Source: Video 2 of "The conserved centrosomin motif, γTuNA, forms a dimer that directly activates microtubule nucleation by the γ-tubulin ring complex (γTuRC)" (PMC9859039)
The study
The authors use purified proteins and Xenopus egg extract to ask whether and how γTuNA, a short conserved domain of the centrosomal protein Cdk5rap2, affects microtubule nucleation by the γ-tubulin ring complex (γTuRC).

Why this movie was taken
It belongs to the cell-free single-molecule TIRF assay. γTuRCs purified from Xenopus egg extract were biotinylated and fixed to a passivated coverslip, then given 15 µM bovine tubulin (5% Alexa 568-labelled) and 1 mM GTP at 33.5 °C. Upper left panel: control buffer. Lower left: 3.3 µM wild-type Xenopus γTuNA (Strep-His tag). Labelled tubulin appears dark on a light background; γTuRC itself is not described as labelled. Right: a plot of microtubule number against time (0–150 s; blue buffer, red γTuNA, shaded error bands), already complete in the first frame. In this assay images were taken every 2 s for 5 min, starting within 1 min of adding the mix. No clock or scale bar is visible in the frames checked; the movie's exact time span is unsure.

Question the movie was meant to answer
Does adding γTuNA change microtubule formation from surface-attached γTuRCs over time, compared with buffer, and if so how?

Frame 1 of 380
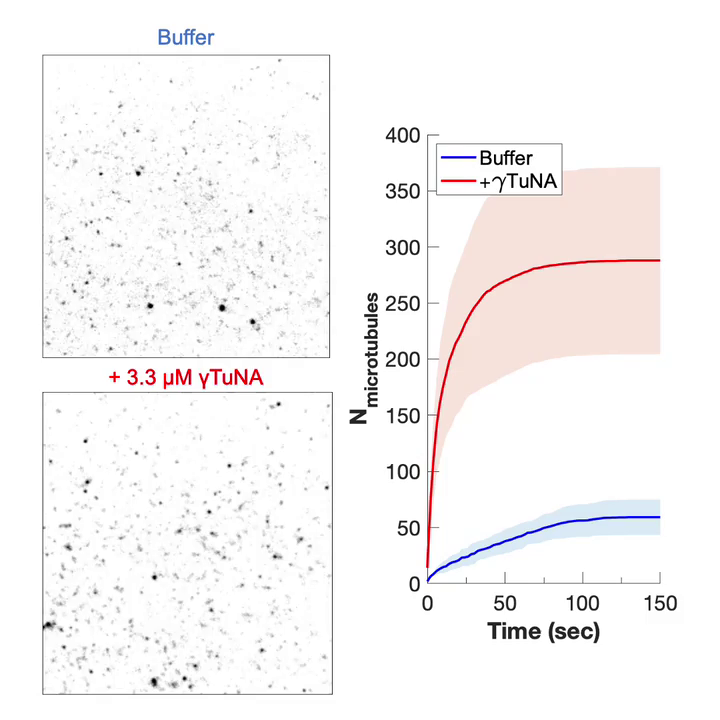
The γ-tubulin ring complex is the cell's microtubule template: a ring of γ-tubulins that binds αβ-tubulin dimers and starts a new filament, capping its minus end while the plus end grows. Starting is the hard step, because a few dimers on the ring tend to fall off before a stable tube wall closes. In other structural work, isolated γTuRC is an open, lopsided ring that matches the 13-protofilament lattice poorly, which probably makes it a weak nucleator (PMC7280788). Here the rings are fixed to glass and fed GTP and 15 µM tubulin, so each filament that appears and elongates should report a ring that has fired. The experiment asks whether γTuNA, the Cdk5rap2 segment, makes these rings fire sooner or more often.

Both reactions are at an early stage and still look much alike: tubulin forms mostly round specks, and neither field has a long microtubule. With γTuNA the specks are somewhat more numerous and distinct, and a minority, roughly one in six, are slightly elongated, probably newly nucleated microtubules. Imaging can start up to a minute after mixing, so some may predate this frame. The dense round spots are probably tubulin aggregates, and since γTuRC is unlabelled, a spot alone does not mark a ring. The plot, already complete, summarises the outcome, so growth in later frames must test it.

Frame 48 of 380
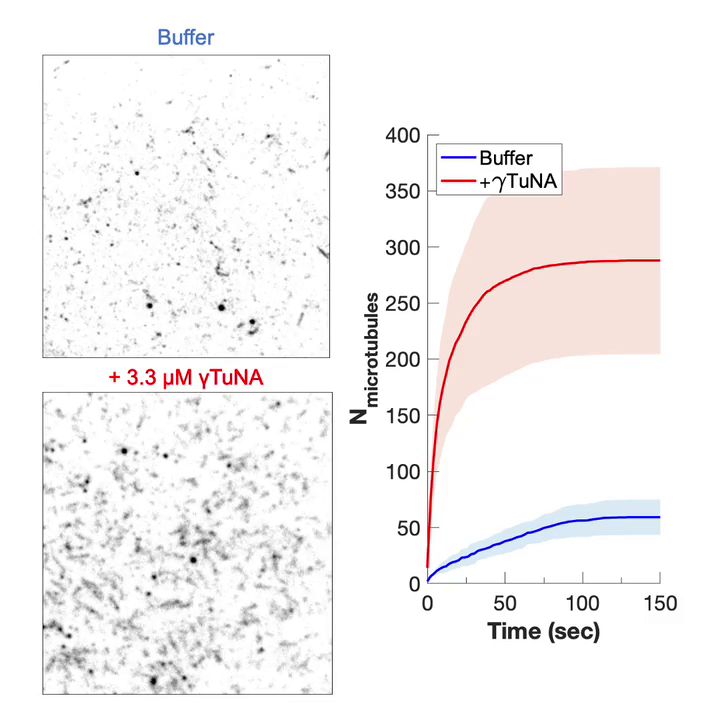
With γTuNA present, many γTuRCs have evidently passed the hard starting step, and their microtubules are now elongating. Specks and short stubs across the field lengthen steadily into a crowd of filaments, which supports the reading that many were newly nucleated microtubules. Because so many grow together and stay similarly short, most probably started within a narrow early window. The γTuNA field also drifts gradually out of focus, with weaker round spots broadening along with the filaments, so the smeared outlines say nothing about whether filaments are tethered or swinging.

The buffer rings have the same tubulin and GTP, yet only about seven short filaments have emerged while most signals remain specks. Tubulin supply therefore does not explain the gap; γTuNA probably lowers the barrier to forming a stable first tube. These panels alone cannot exclude ring-independent nucleation.

Some dense round spots land during the interval with γTuNA and do not elongate, as expected of aggregates.

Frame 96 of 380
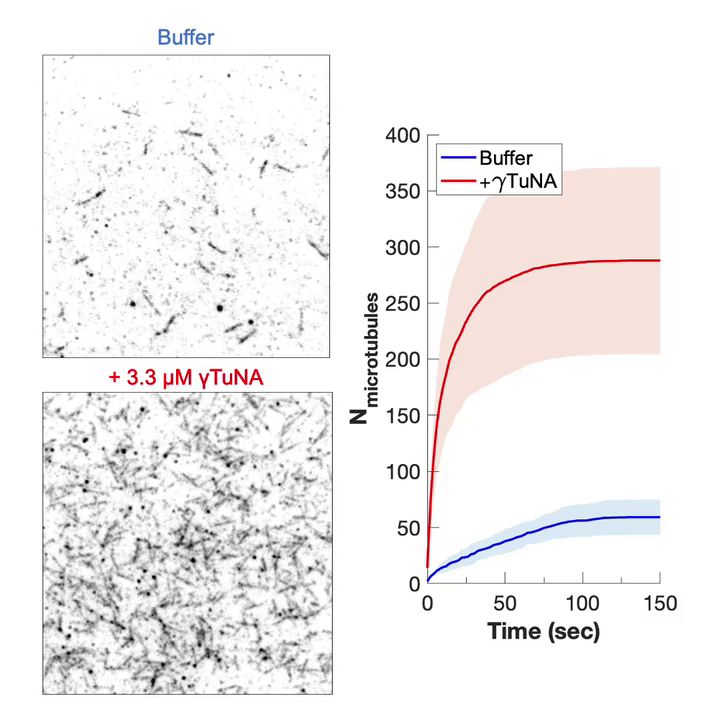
Microtubules in both reactions are now mainly elongating, and the difference between the reactions lies in how many there are. The buffer rings have produced roughly twenty to twenty-five clear filaments, several grown from the short pieces seen earlier, while most specks still have not extended. With γTuNA, a dense, overlapping population covers the surface, yet its individual microtubules look no longer than those in buffer. That fits γTuNA helping γTuRC start filaments, probably by stabilising the first tubulin assembly, rather than speeding tubulin addition at plus ends.

The γTuNA filaments lengthen gradually, then between one image and the next become crisp along with many fine specks. This is refocusing, so the jump should not be read as a burst of nucleation. The crowd was already present while blurred, so early, widespread nucleation stands.

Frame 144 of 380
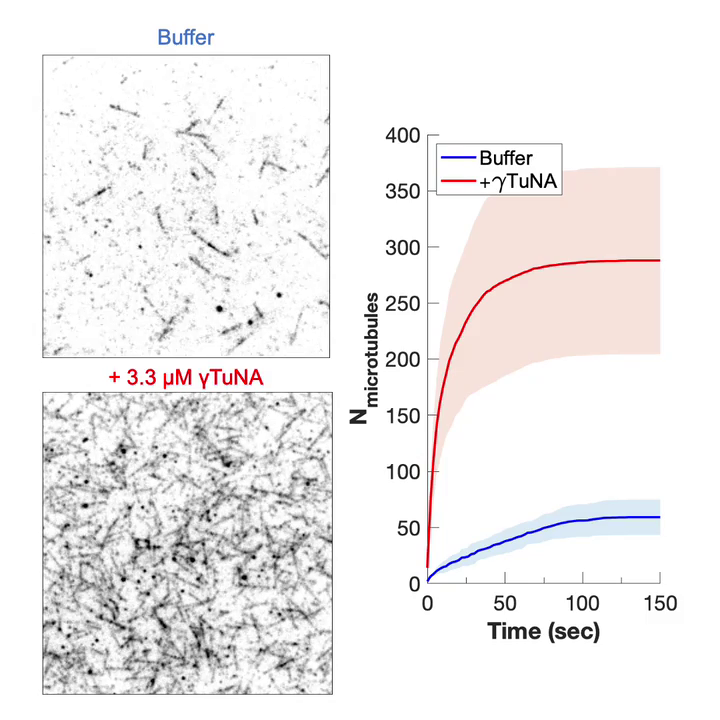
Elongation now dominates with γTuNA, while the buffer rings are still firing one at a time. In buffer, several established microtubules lengthen, and a few filaments emerge where there had been at most specks. That slow trickle is what a high starting barrier predicts: each ring waits for a rare chance assembly of tubulin to become stable. Near the centre, two short filaments that began in line with each other become one continuous track as the gap between them fills, so this long track probably contains two microtubules rather than one fast-growing one. Many filaments keep their position and orientation as they lengthen, which fits surface attachment; the one at upper left grows from a single end while its other end stays put, as a ring-capped minus end would.

With γTuNA, the existing filaments extend into a denser, overlapping mesh, with no obvious second wave of short stubs. Continued growth means soluble tubulin is not exhausted, so the plotted plateau more likely reflects rings that have already fired, or crowding that hides new starts.

In buffer, one dense round spot leaves and another arrives without growing, which supports calling these spots loosely bound aggregates.

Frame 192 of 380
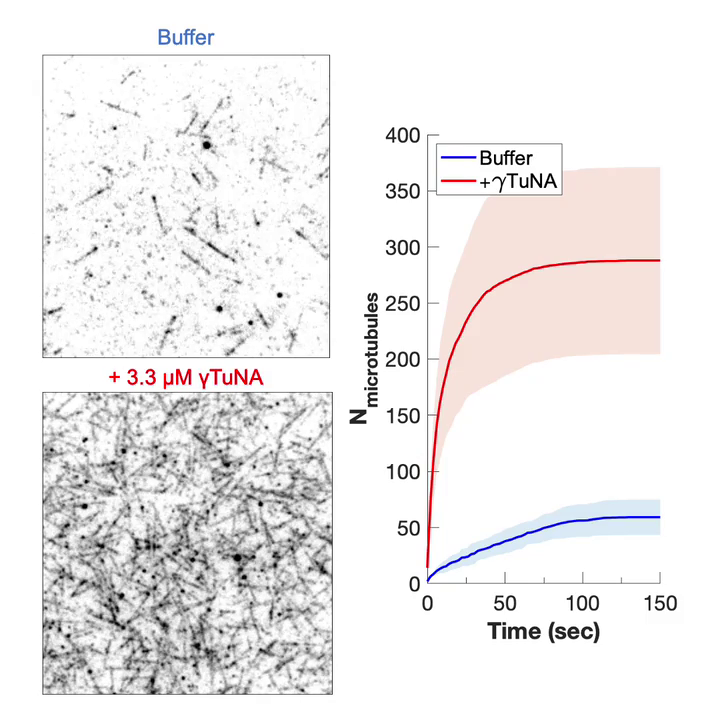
Microtubules already started are still elongating in both reactions, and few new ones join them, so the gap set by early nucleation persists. In buffer, the long central track and several other filaments extend. Two of them, one left of centre and one at upper left, lengthen at one end only while the other end stays fixed. That fits a γTuRC-capped minus end with growth at the plus end, although polarity is not marked.

Not every filament is stable. A long buffer filament toward the lower left, which had been growing steadily, loses its outer half within about one image and the rest within several more. This is most likely catastrophe, the switch to rapid shrinkage from the growing end, though release and lift-off from the thin illuminated layer could contribute. Another toward the right edge only dims, which is harder to assign. Most buffer specks remain unextended, as expected if few of the rings there fire.

With γTuNA, the mesh gains length and overlap, again without a visible wave of stubs, though crowding could hide some. Large aggregates land in both reactions, and the one with γTuNA stays put without sprouting a recognisable filament, so it is probably not a nucleation site.

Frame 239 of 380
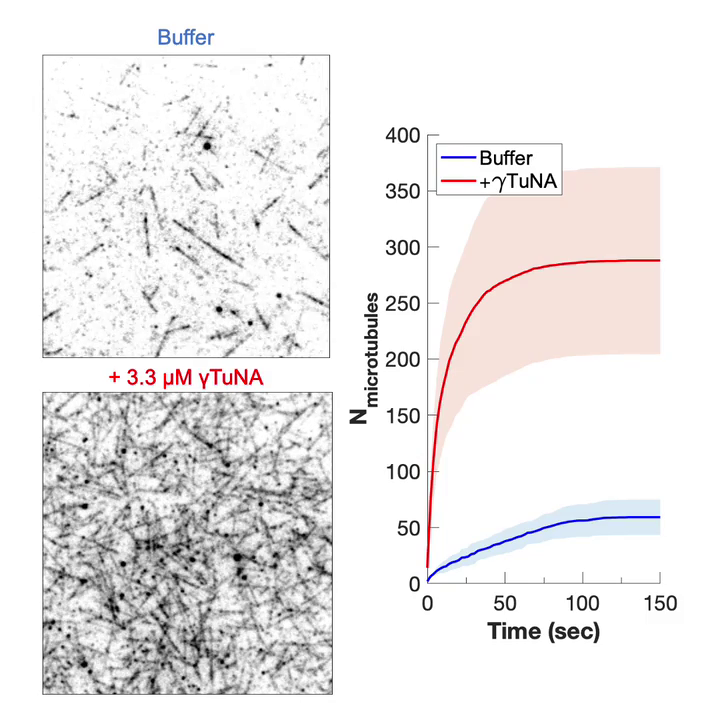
Elongation of existing microtubules still dominates, and the buffer reaction has not come close to catching up despite its extra time. The long central buffer track extends at both ends. A single microtubule capped by a ring should not do this, but the track arose from two in-line filaments, so two microtubules growing outward in opposite directions explain it best.

Several more buffer filaments become visible, and they arrive in two ways. Some lengthen gradually. Others, including one left of centre and two nearer the right side, appear within one image at nearly full length, far too fast for polymerisation, so they were already growing and settled into the thin illuminated layer. The one left of centre and one nearer the right then extend mainly from one end. In a similar human γTuRC assay, ring-anchored microtubules sometimes grew out of the illuminated layer and later aligned with the surface growing at one end, whereas those nucleated in solution landed with two dynamic ends (PMC7280788). One-ended growth therefore favours anchored microtubules here without proving it. New arrivals cannot all be counted as fresh firing of rings, and the "one at a time" trickle noted earlier may include some of these.

With γTuNA, the mesh thickens as filaments lengthen and overlap, showing that polymerisable tubulin remains. Individual new starts can no longer be resolved, while some round aggregates touch down only briefly.

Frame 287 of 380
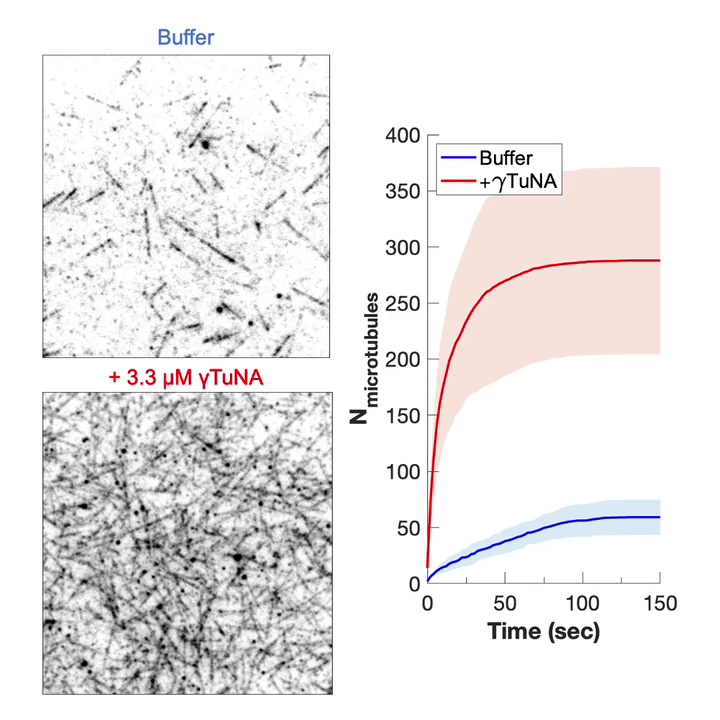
Buffer is still gaining visible microtubules while the γTuNA surface is close to saturated, yet the large gap between them persists. The number of clear buffer filaments rises from about thirty to about fifty in this interval, even though the plotted count is flat by then if its clock starts near the first image. In an earlier version of this assay, each filament was dated back to its estimated start time (PMC7338055), so many of these were probably nucleated earlier and only now became long enough or close enough to the glass to see.

Both routes are visible. A filament at the left edge appears at once at length, too abruptly for ordinary elongation, so it probably settled into the thin illuminated layer. Others near the bottom and right lengthen gradually at one end. The long central track reaches a little farther at both ends, as expected of two overlapping microtubules growing apart. A few filaments at the right and lower right fade, by shortening or by leaving the layer.

With γTuNA, the mesh rearranges locally but barely becomes denser. Steady elongation in buffer argues against a general loss of growth in this assay, so growth out of the illuminated layer or hidden by overlap is likely, though local slowing is not excluded. The mesh shows no widespread disassembly.

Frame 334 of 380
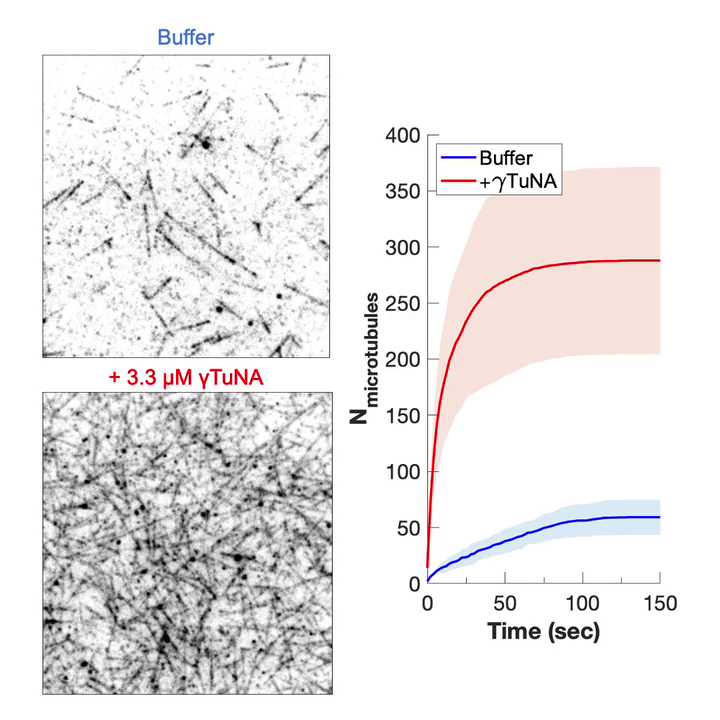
Both reactions now roughly hold their microtubule numbers while filaments continue to elongate, so the early difference in nucleation remains the main outcome. In buffer, the count stays near fifty, and filaments that have been followed since early on, such as those left of centre and near the bottom, still extend at one end at much the same pace as before. Soluble tubulin is therefore not limiting. The long central track reaches farther at its lower right. A nearly parallel neighbour, present since the early frames as a separate filament, has extended alongside it; it stays clearly apart and so does not itself account for the track's growth at both ends, which fits two in-line microtubules.

Other buffer filaments are lost. A long one at the right edge disappears within a few images and leaves only a short dark piece near the edge, which suggests rapid shrinkage, although it also dims along its length and may partly have left the illuminated layer. Some at lower left simply fade.

With γTuNA, the mesh stays about as dense but rearranges, and a dense body appears near the bottom centre where filaments converge. This is probably an aggregate landing or caught among microtubules; those filaments were largely present beforehand, so it is weak evidence for a nucleation site.

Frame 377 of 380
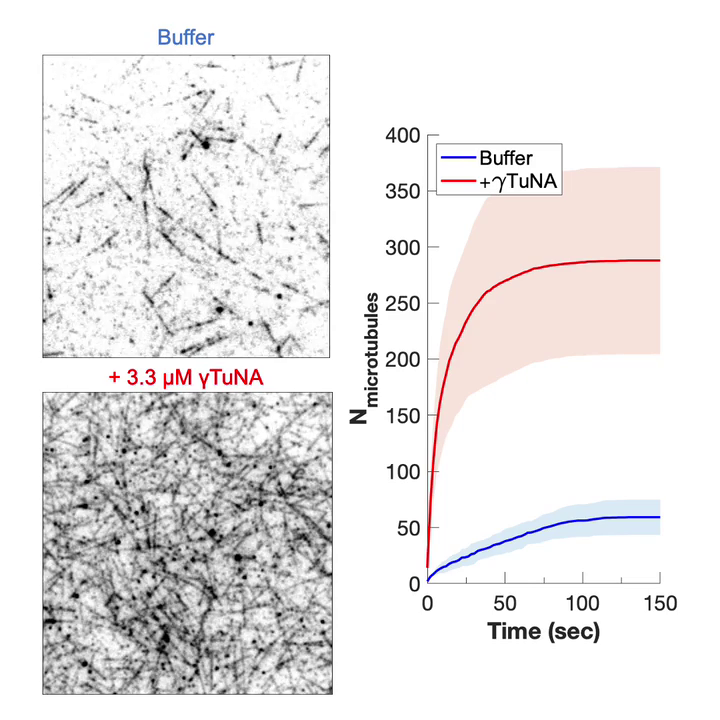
Both reactions end with their populations maintained, and the buffer rings never make up the early deficit. Microtubules are still dynamic in buffer: many keep extending at one end, while two on the right shrink back from the end that had been growing and vanish within roughly 10–15 s, about ten times faster than neighbouring filaments grow. That is how catastrophe looks, so at least some losses are depolymerisation rather than exit from the illuminated layer. Short filaments appear right of centre, and others dim. The aggregate near the top centre now has several dark filaments around it, with at least two tips lengthening outward; it may have caught microtubules that were already there or may help start some.

With γTuNA, the mesh grows somewhat denser again, its signal covering about 65% of the surface against 58% at the start of the interval, while filaments shift and bend locally. An aggregate near the centre jumps to a new position and stays, and the earlier one at the bottom remains where filaments converge; neither clearly sprouts filaments.

The plot agrees: γTuNA gives about 290 microtubules against 60, and most appear far sooner. γTuNA therefore raises nucleation strongly, probably by helping γTuRC stabilise the first tubulin assembly. These panels show neither ring structure nor a ring-free control, so that mechanism remains inferred.

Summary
ΓTuRC is a ring of γ-tubulins that templates a microtubule. αβ-tubulin dimers bind it, and once enough hold together to form a stable tube, the filament elongates quickly. That first assembly is the bottleneck, and these reactions show it being overcome at different rates. No clock is visible, but each panel holds 152 successive images, which matches one every 2 s for 5 min, or about 0.8 s per frame; the plot would then cover only the first half.

At frame 1 both fields were mostly specks, slightly more numerous and elongated with γTuNA. By frame 96 (about 76 s), γTuNA had a dense population and buffer roughly 20–25 clear filaments. Buffer filaments then lengthened, mostly at one end, and their visible number rose to about fifty by frame 287 (about 230 s), partly because filaments settled into view already long. To frame 377, numbers roughly held while filaments kept growing; a few buffer filaments shrank back rapidly from the growing end, as in catastrophe.

The plot shows γTuNA reaching half its final count within about 10 s and levelling near 290 by 80–100 s. Buffer takes about 35 s to reach half and levels near 60 by about 120 s.

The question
Yes: with γTuNA, many more microtubules form, and most form earlier. Frames 48 and 96 show this best, before overlap hides individual filaments. Frames 192–377 show that buffer never catches up. The plotted difference is about fivefold at the plateau, with well-separated error bands.

The movie answers the change in number and timing clearly, but the mechanism only partly. One-ended growth of many buffer filaments fits ring-capped minus ends, yet γTuRC is unlabelled and no ring-free control is shown. A companion movie from the same paper includes an F75A γTuNA field that stays close to buffer in filament number (29 against 26 detected at its frame 96), with L77A between. In other work F75A disrupts binding of the short CDK5RAP2 fragment to γTuRC (PMC12273628). This supports an effect through ring binding, though each field is a single example. It does not show that γTuNA works by stabilising the first tubulin on the ring.

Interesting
1. The plotted buffer count is flat after about 120 s, yet visible buffer filaments roughly double between about 150 and 230 s. The plateau may partly reflect dating filaments back to their start, as in an earlier version of this assay (PMC7338055), so it need not mean that capable rings have run out. In human γTuRC work, only about 0.5% of rings fired within 9 min, with a constant chance over time (PMC7280788). Moderate confidence, since the movie is one field and the plot may pool several. Adding γTuNA after the buffer plateau would test whether silent rings can be rescued.

2. Individual microtubules looked no longer with γTuNA than in buffer at frame 96. γTuNA may therefore act on starting rather than elongation. Moderate confidence, as crowding cuts measured lengths short. Kymographs of growth speed and catastrophe, at low ring density with and without γTuNA, would test it.

3. An earlier single-molecule study with Xenopus γTuRC found only a 1.4-fold effect of γTuNA, at 10.5 µM tubulin (PMC7338055), against about fivefold here. Full-length CDK5RAP2 later raised human γTuRC nucleation about threefold when added to fixed complexes and more than 20-fold after premixing (PMC10940162). Construct, tag, tubulin level or how fully the rings are occupied may explain the gap. Low confidence in which. Testing both constructs side by side, with labelled rings and matched tubulin, would separate them.

